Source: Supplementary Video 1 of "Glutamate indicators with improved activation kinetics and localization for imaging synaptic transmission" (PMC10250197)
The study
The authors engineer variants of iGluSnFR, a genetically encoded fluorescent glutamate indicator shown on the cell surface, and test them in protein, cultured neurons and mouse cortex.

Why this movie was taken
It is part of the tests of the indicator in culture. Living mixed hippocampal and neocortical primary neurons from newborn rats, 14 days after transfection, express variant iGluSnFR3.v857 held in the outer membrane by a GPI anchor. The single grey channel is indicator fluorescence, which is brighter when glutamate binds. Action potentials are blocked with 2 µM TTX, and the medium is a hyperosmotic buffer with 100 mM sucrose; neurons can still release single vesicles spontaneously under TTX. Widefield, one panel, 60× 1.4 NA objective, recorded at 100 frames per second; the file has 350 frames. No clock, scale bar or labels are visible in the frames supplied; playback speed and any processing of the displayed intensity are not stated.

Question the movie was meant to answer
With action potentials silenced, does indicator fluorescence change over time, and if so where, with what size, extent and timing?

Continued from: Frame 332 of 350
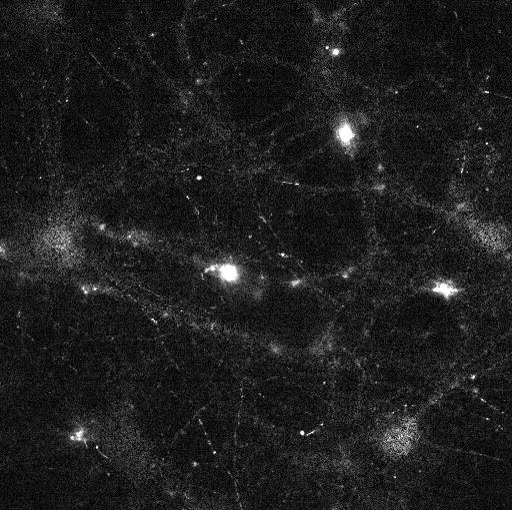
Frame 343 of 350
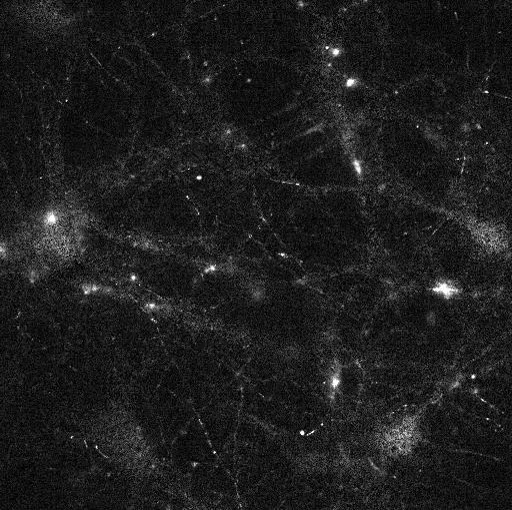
The two large releases at frame 332 clear within about 40 ms. On the descending dendrite the flare is a faint blur by 334 and nearly gone by 336, while the one on the left soma's upper process shrinks to a compact spot, then leaves only the persistent speck. Rapid glutamate spread and unbinding explain both.

That dendrite soon receives more glutamate: a weak site just above the old flare is lit at 337–339, then at 341 a brighter spot lies within the old footprint, so that site probably refires after about 90 ms, with a second spot farther along. By 343 the first is gone, the second persists and a new one fires higher up, an order that argues against glutamate travelling down the shaft.

Sites around the left soma take turns at 337, 339 and 343, and a lower-central process flares at 343 with a glow elongated along its membrane. The hotspot stays lit throughout, probably by continued fusion; release elsewhere remains local.

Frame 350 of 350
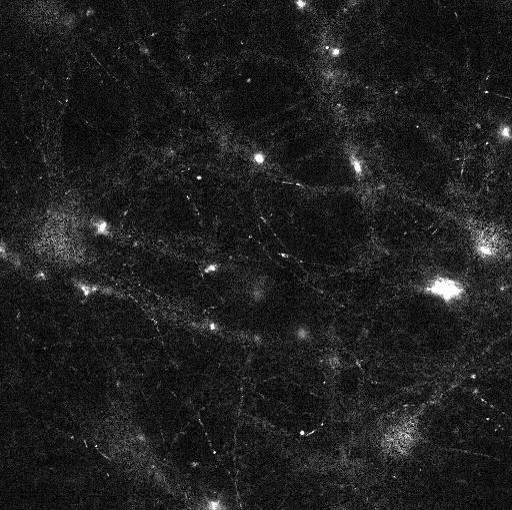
Synapses end the recording as they began, releasing glutamate locally and independently. Beside the right soma, a saturated flare absent at frame 345 is present by 347, then shrinks each frame to a small spot at 350. This fits a large, probably multivesicular release cleared over about 30 ms. A smaller flash near the lower-right soma at 347 becomes a faint smear by 348 and is nearly gone at 349, so clearance time probably varies with the glutamate load.

The hotspot instead widens by 347 and stays broad through 350, again favouring repeated fusion. The descending dendrite's distal site also stays lit, swelling at 347–348, so it probably releases repeatedly too.

Near the left soma, a spot weak at 348 grows through 350, as if fusion is building. On the lower-left cell's process, one site fades after 347 and another fires farther along at 350. New flashes at 350, including one on the upper-central process, remain scattered; over 3.5 s, no sampled view shows a network-wide event.

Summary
Neurons carry iGluSnFR3.v857 on their outer membrane, so the indicator brightens when glutamate leaves a terminal and reaches it. With spikes blocked by TTX, the terminals probably released vesicles spontaneously throughout the 3.5 s recording. Scattered sites on dendrite-like processes, at soma edges and along thin neurites brightened abruptly, then usually faded within tens of milliseconds as glutamate presumably spread away and unbound.

Most sites fired only once; a minority repeated. The right-hand hotspot was lit in nearly 80% of frames: at 0–0.17 s, at 0.23–0.44 s, then in many further bursts to the end. It fell dark at about 0.49–0.55, 0.63, 1.72, 1.89, 2.36, 2.79 and 3.21 s, often clearing within 20 ms and restarting within tens of milliseconds. Large flares struck two sites near the left soma 10 ms apart (2.10–2.11 s) and cleared in about 40–50 ms.

Soma haze barely changed apart from local glows. The round upper-centre spot is present at frame 1, but fades out by 2.4 s and returns in one frame, so it is not simply a constant particle.

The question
Yes: indicator fluorescence changes repeatedly while action potentials are silenced. Counting clear brightenings gives roughly 300 per second at about 400 sites, with at most 8–9 peaking in any one frame and frame-to-frame scatter close to that of random, independent events; there is no network-wide event. Away from the hotspot, a typical event rises within 10–20 ms and falls to about a third in 10–30 ms, while hotspot plateaus last 100 ms or more. A typical footprint at half height is about one-fifth of the lower-right soma's width, and the broadest exceed a third. With no scale bar, a saturated display and widefield blur, I cannot give micrometres, fractional brightness changes or vesicle counts. Spontaneous vesicle fusion is the best explanation, but without controls the movie cannot prove single-vesicle origin or a sucrose effect.

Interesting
1. The hotspot fires in bursts separated by dark lulls. In cultured neurons without sucrose, single boutons averaged about 0.02 spontaneous releases per second, with wide variation and more at boutons holding more ready vesicles [PMC11063817]. One unusually active terminal, or several synapses on crossing neurites, could produce this. I am fairly sure that release repeats, but unsure how many synapses contribute. Higher-resolution imaging with vesicle and postsynaptic markers, or electron microscopy of the same site, could tell.

2. Separate sites sometimes light together: two along one process at 171–172, the left soma and its lower process at 211–212, and several on one shaft at 303–304. Over the whole movie, however, pairs up to about three soma widths apart coincide no more often than with shuffled times (for example 193 against 196 expected, at one to one and a half soma widths), so chance is sufficient. A few truly linked pairs could still hide in this number; tracing single axons and imaging presynaptic calcium would test that.

3. Two halo-free specks, in the upper centre and at the end of a short neurite, fade over roughly 0.5 s and then return within one frame, at 2.41 and 0.48 s. Different moments rule out a whole-image change, and the slow fade does not fit release. A local baseline correction in the display, or indicator in a compartment whose acidity changes, could explain it; I do not know which. The neurite-end speck is also engulfed by a flare at 2.64–2.66 s, so a release site probably lies nearby. Unprocessed recordings and a glutamate-insensitive indicator mutant could separate these explanations.

